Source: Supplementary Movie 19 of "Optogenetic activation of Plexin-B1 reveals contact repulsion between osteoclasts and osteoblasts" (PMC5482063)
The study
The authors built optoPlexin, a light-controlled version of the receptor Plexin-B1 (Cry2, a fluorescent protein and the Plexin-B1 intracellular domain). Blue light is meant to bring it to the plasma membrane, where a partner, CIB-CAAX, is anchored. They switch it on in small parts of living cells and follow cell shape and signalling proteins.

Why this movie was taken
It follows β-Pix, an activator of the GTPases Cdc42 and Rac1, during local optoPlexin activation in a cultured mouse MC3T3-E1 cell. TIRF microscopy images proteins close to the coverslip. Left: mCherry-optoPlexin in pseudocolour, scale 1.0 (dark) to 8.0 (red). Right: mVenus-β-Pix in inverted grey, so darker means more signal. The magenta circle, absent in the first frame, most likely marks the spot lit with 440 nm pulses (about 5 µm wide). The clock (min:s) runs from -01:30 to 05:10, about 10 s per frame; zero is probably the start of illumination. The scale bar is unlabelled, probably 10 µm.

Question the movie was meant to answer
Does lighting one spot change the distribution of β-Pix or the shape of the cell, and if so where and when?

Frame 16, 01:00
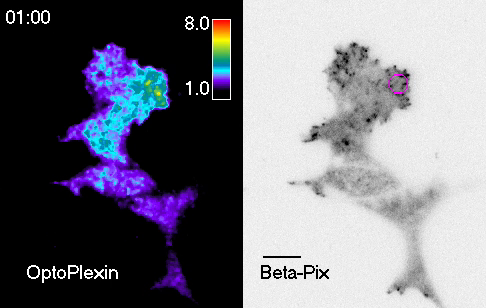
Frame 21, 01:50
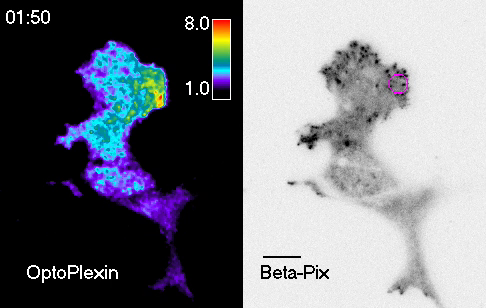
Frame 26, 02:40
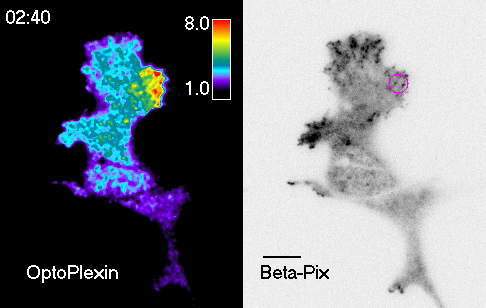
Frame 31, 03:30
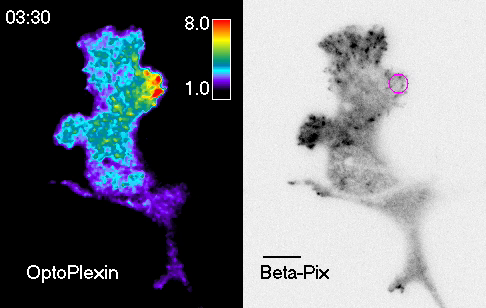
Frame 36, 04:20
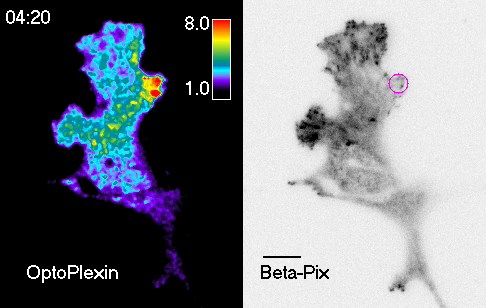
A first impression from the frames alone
A retracting protrusion on the far flank reverses within about 30 s of light and becomes the cell's densest β-Pix site. Seen: the protrusion draws in before light, starts to extend at about 00:30, and fills with β-Pix that becomes denser than any front at baseline. It keeps pushing out at 05:10. The reversal comes more than a minute before β-Pix visibly falls in the spot, so release of β-Pix from the lit lobe cannot have started it. Inference: a fast long-range signal (membrane tension, a shift in competition for active Rac/Cdc42, or optoPlexin's Ras-family GAP activity) could do this. Chance reversal is a strong alternative.

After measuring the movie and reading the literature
Far edge pushes out before lit edge retreats
In one bone-forming cell, a shrinking tip 27 µm from a lit spot began to grow and fill with β-Pix about 20 seconds after light, a minute or more before the lit side shrank or lost β-Pix, but whether the light caused it is untested.

The test that would settle the cause, long recordings with mock light, is not among these movies. What follows is one protrusion in one cell.

The observation holds. A pointed protrusion 27 µm from the lit spot drew in by about 2.5 µm during the baseline. Its area turned from shrinking to growing at 17-21 s (95% range 10-28 s), its tip advanced from about 50 s, and it filled with β-Pix until it exceeded every baseline site. It was still enlarging at the end, after a plateau in tip position. The lit lobe began to shrink only at about 80 s, and its β-Pix fell from about 96-120 s. Drift, focus and threshold do not account for this.

The order matters because the paper shows this very paddle as an induced protrusion (Fig. 9a,b). It proposes local β-Pix loss and redistribution to distal regions, with retraction first and protrusion about 75 s later; its 11 paired cells follow that order. In this cell the order is reversed, so bulk release from the lit lobe did not start the paddle, though it may have fed it later. β-Pix signal near the coverslip also rose by about a third overall, so the lobe need not be the source.

Whether light caused the reversal cannot be told. A second unlit front in the same cell turned about 34 s before light. The flank was already near its minimum when light came on. No other movie of five gave a clear light-locked reversal. In the paxillin movie the far paddle grows long before the lit lobe retracts, but starts around or slightly before light; the myosin movie appears to follow the paper's order. Elsewhere, edge-growth onsets ran at 54 in about 55 min, mutants included, with no excess in the first 40 s. A stricter detector gave 16 in about 53 min, though none in delPBD. A chance reversal somewhere on a cell within 40 s is therefore roughly one in five to one in two; this is inference, and one chosen edge would be rarer.

A fast signal remains possible: RhoA responds about 20 s after optoPlexin recruitment, and local Rho raises Rac at the opposite side in HL-60 cells through contraction. No contraction is visible beforehand here, and tension and Rac are unmeasured.

My reading is spontaneous reversal, later reinforced by real repolarisation (about 0.63), with fast coupling next (about 0.2). What is left as new is small: the paper's illustrative β-Pix cell does not follow its average order. Aligning far-edge onsets to light in the authors' 18 β-Pix cells, against mock light, would decide it.

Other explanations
1. Fast long-range Rho-to-Rac or mechanical coupling from the spot (about 0.2). For: fitted onset 10-28 s after light; the paper gives RhoA activation about 20 s behind optoPlexin recruitment, so it is just fast enough; local Rho raises Rac at the opposite side in HL-60 cells. Against: no visible lobe contraction until about 80 s; 0 clear repeats in 5 movies; another front turned before light. Untested: tension, Rac, flow.
2. optoPlexin acting at the flank itself, by diffusion or stray light (about 0.08). For: opto signal rises beyond the circle after onset. Against: the flank opto value is 1.3-1.4 from 0 to 20 s and then rises together with area; local activation is reported to cause retraction.
3. β-Pix released from the lit lobe starts the paddle (about 0.03). Against: wrong order by 70-100 s. It may still feed later growth.
4. Focus, drift or threshold artefact (about 0.02). Against: three thresholds agree, the paddle is visible in both channels, no sharpness jump.

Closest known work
PMC5482063 (source, opened): same cell, same paddle, same β-Pix filling. It reports retraction first and protrusion later; the pre-light behaviour and the order in this cell are not reported.
PMC13279283 (Nat Cell Biol 2026, passages opened), nearest outside paper: local opto-LARG Rho activation in HL-60 cells raises Rac at the opposite side through myosin contraction, cortical flow, blebbing, PIP2 and PI3K. Same: local Rho, distant protrusion. Differs: other cell type, a GEF rather than plexin, mechanism tested in populations; here one adherent cell with no contraction visible beforehand.
PMC12113259 (abstract only): recruiting one RhoA GEF gives retraction or protrusion according to its basal level.
PMC4766498 (abstract only): Rho GTPase activities at fibroblast edges fluctuate at sub-minute scale, consistent with chance reversals.
Left as new: only the reversed order of events in this one cell.

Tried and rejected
Drift, repeated frames, focus jump and threshold dependence: rejected; phase correlation returned zeros and was not relied on. S20 as a second light-locked case: in 7 of 8 fits the interval ends before light, and one (threshold 30, long window, -16 to +2 s) includes it, so not accepted. Search for extra edge onsets just after light: none, but low-powered: short baselines, overlapping edge windows, lit edges not excluded, masks in optoPlexin movies depend on brightness, and some S20/S16 hits near thin tails may be segmentation flicker. Both detectors do find the visible S19 flank event. Not run: timing of far against lit edges in S16 and S18.

